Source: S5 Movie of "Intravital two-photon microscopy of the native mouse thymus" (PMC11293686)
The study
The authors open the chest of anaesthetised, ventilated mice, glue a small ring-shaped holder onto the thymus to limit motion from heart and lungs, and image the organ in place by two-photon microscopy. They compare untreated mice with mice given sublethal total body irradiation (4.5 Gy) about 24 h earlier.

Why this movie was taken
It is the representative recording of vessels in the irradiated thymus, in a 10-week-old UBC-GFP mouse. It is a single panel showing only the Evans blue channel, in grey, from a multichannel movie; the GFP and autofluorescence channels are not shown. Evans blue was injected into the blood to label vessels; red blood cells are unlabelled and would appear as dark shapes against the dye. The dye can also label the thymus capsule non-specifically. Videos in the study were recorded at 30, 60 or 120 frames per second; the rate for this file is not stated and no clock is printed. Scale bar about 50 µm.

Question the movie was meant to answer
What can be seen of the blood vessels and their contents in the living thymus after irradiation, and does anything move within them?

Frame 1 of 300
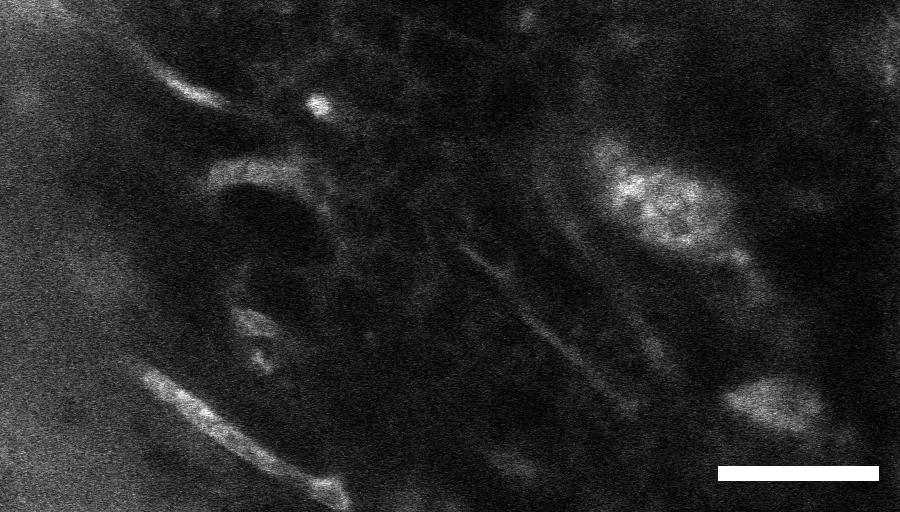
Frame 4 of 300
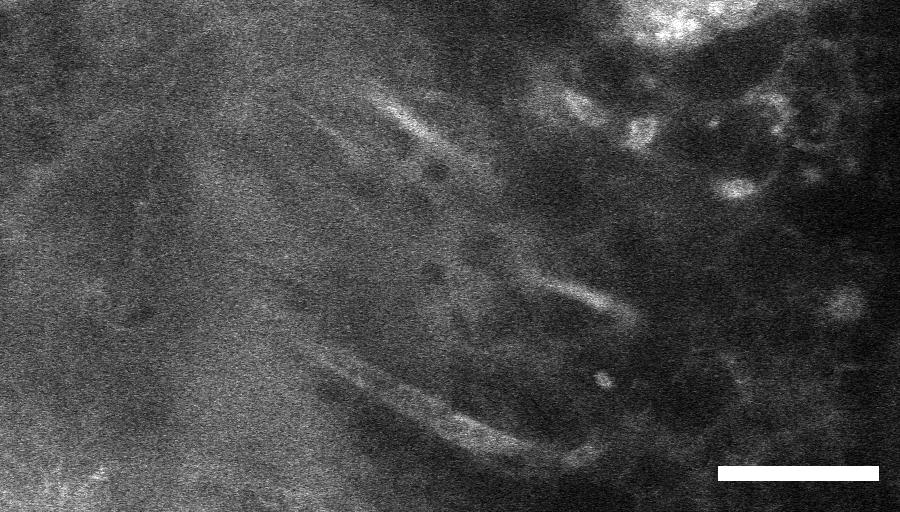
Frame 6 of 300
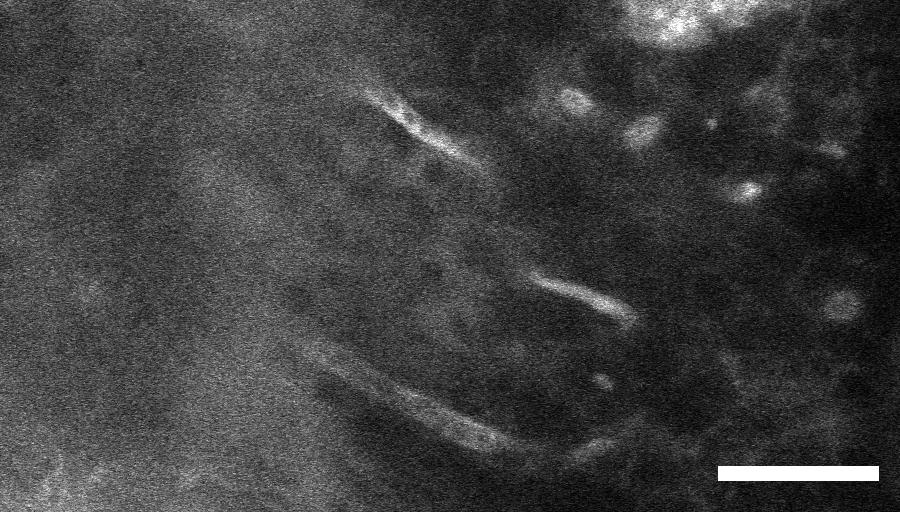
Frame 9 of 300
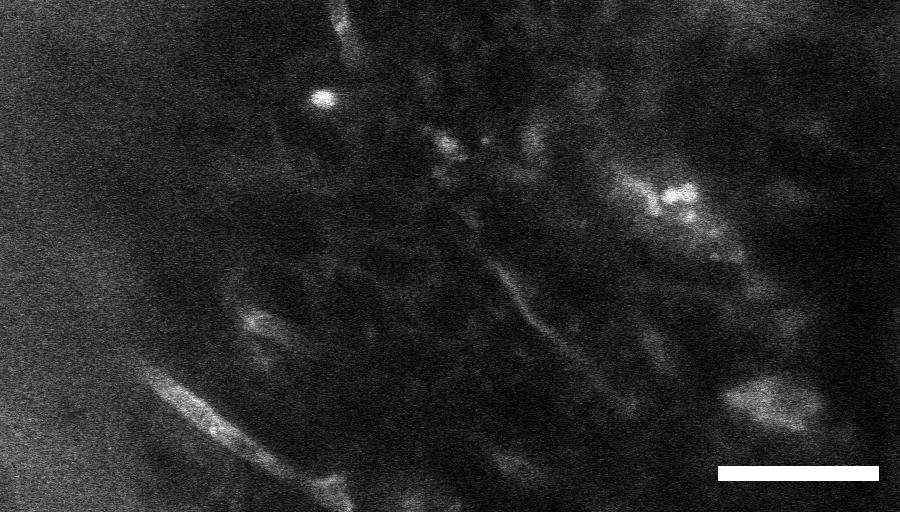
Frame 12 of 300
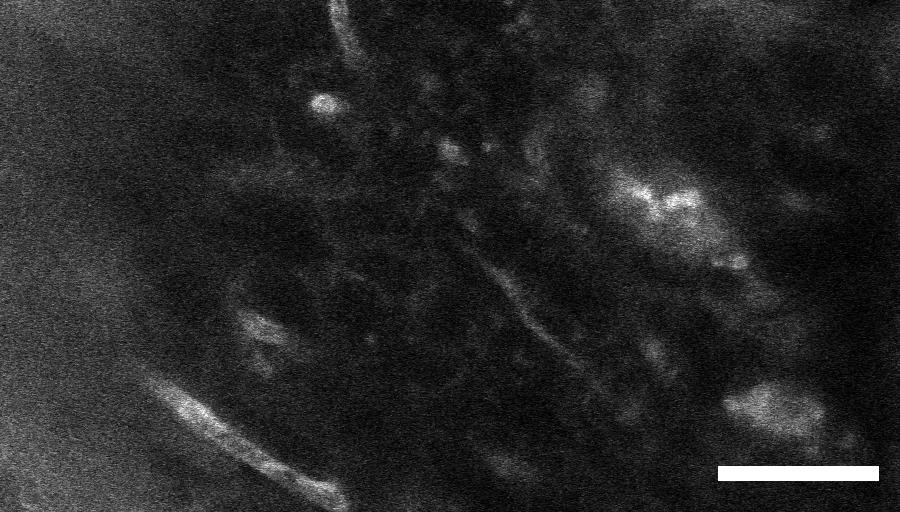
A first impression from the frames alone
A vessel-sized, dye-rich body keeps a fixed internal pattern and may be a focus of dye-laden or dying cells. Seen: bright and dark patches a few micrometres across recur at matched depth at 66, 112, 211, 223, 257, 267, 291 and 300, while plasma patterns in the forked vessel change within frames. The clumps join the body at a neighbouring depth. A short tail with a bright spot and a faint rounded end also recurs. Established: Evans blue-albumin can be taken up by phagocytes, and Evans blue enters cells whose membrane has failed. Irradiation at this dose kills many thymocytes. Inference: besides stalled blood or stained stroma, the body could be macrophages or dendritic cells holding dye, or a cluster of permeable dead cells. The background does not explain it.

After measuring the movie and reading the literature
A motionless dye-filled body in irradiated thymus
In one irradiated mouse thymus a dye-filled body about 40 micrometres long keeps the same patchy interior throughout the recording while the contents of nearby vessels keep changing; what the body is made of, and whether irradiation caused it, cannot be told.

What cannot be settled comes first. The proposed identity, dye-laden phagocytes or dying cells, needs a vessel-wall label, a second plasma dye, cell labels and a death dye; none exists here. The one available test, GFP, was run and is undecided.

The observation itself holds for the one body named. Breathing sweeps the focal plane through the thymus about every 11 frames, so I compared only frames at matched depth. The body's fine pattern is 93-94% static, with no decay from adjacent frames to frames 151-300 apart; larger vessels in the same frames are 60-65% static as their contents change. The V-shaped clumps are the same body at a neighbouring depth, 90-92% static. One control went against the simplest argument: a wide vessel in an untreated mouse varies even less over time, because cells blur together. That vessel is smooth, whereas this body keeps a coarse texture about 5 um in grain, so I still read its interior as fixed. Two more mottled bodies lie in the field, but the lower-right one partly overlaps vessels in static share and the top one is unresolved with 4-15 frames. Fixed interior: 1 of 3.

S4 is the same recording with GFP. Body 1 has less GFP than its surroundings at the deep level (0.82) but not at the V level (0.98), and vessels range from 0.71 to 1.08. Dye and GFP are opposed inside body 1 (r about -0.45), which would fit dye around live cells. It did not repeat in the other two bodies, and similar values occur in some flowing vessels. It therefore excludes neither living nor dead cells.

Published work offers an ordinary account: in normal mouse thymus, intravenous dextran fills interlobular vessel-rich regions and is captured there by dendritic cells. I put retained dye in such a compartment at 40%, a stalled or packed large vessel at 28% and a focus of dead cells at 15%. The last has a precedent: trypan blue marks dead thymocytes in live mice, and the source paper's irradiated ex vivo panel shows round dye-filled cells.

No link to irradiation is shown: 0 of 2 untreated recordings contain a comparable body, but depth and region were unmatched, and they do contain stained capsule and a static fibrous patch. If the rate is 30 frames per second the movie lasts ten seconds, so slow movement would be missed. The source paper shows the body without describing it; all its figures were viewed.

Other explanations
1. Large vein or sinus with stalled or packed blood, about 28%. For: size, tail, static gaps, low GFP at the deep level; the paper reports vessels up to 45 um. Against: neighbours flow; no tube followed through depth. Not excluded.
2. Focus of dead, dye-permeable cells, about 15%. For: 24 h after 4.5 Gy; low GFP would fit; trypan blue, a related dye, marks dead thymocytes in live mice (PMC11352400); irradiated S2C shows round dye-filled cells. Against: no separate round cells resolved in the body. Not excluded.
3. Dye-stained septum or stroma, about 10%. For: stained capsule, static S3 patch. Against: granular rather than fibrous texture.
4. Live dye-laden macrophages or dendritic cells forming most clumps, about 5%. Against: universal GFP should mark them, and body 1 clumps are its GFP-poorest part, but this is weak since the same test failed in bodies 2-3; thymic macrophages did not take up intravenous ovalbumin.
5. Ordinary brisk flow, breathing or display artefact, about 2%. Against: phase-matched static texture with no decay.

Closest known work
Nearest: PMC3397991 (passages opened). Same: blood-borne tracer pervades vessel-rich interlobular regions of mouse thymus and is held by cells there. Different: dextran, sections, no irradiation, no live view. Left as new: only that one such dye-rich body is fixed on a seconds scale beside flowing vessels, if it is the same structure.
PMC11352400 (passages opened): trypan blue marks dead thymocytes in vivo; different dye and insult.
PMC8553756 (passages opened): transendothelial dendritic cells in thymus; single cells, not 40-um bodies.
PMC11293686 (source, opened): leakage after irradiation; no account of the body.
PMC12539399 (abstract only): cyst-like epithelial networks; remote.

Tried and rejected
Plain pair correlations: noise sets the ceiling and one box included the scale bar; replaced by column splitting. Low dynamic variation as proof of stasis: rejected after the S3 wide-vessel control. GFP-dye opposition as evidence for dye around live cells: used in my first draft, now withdrawn because it failed in bodies 2 and 3 and appeared in flowing vessels. 'At least three fixed bodies': withdrawn; fixed interior is clear in 1 of 3. Link with irradiation: not accepted; one irradiated and two untreated recordings, unmatched.

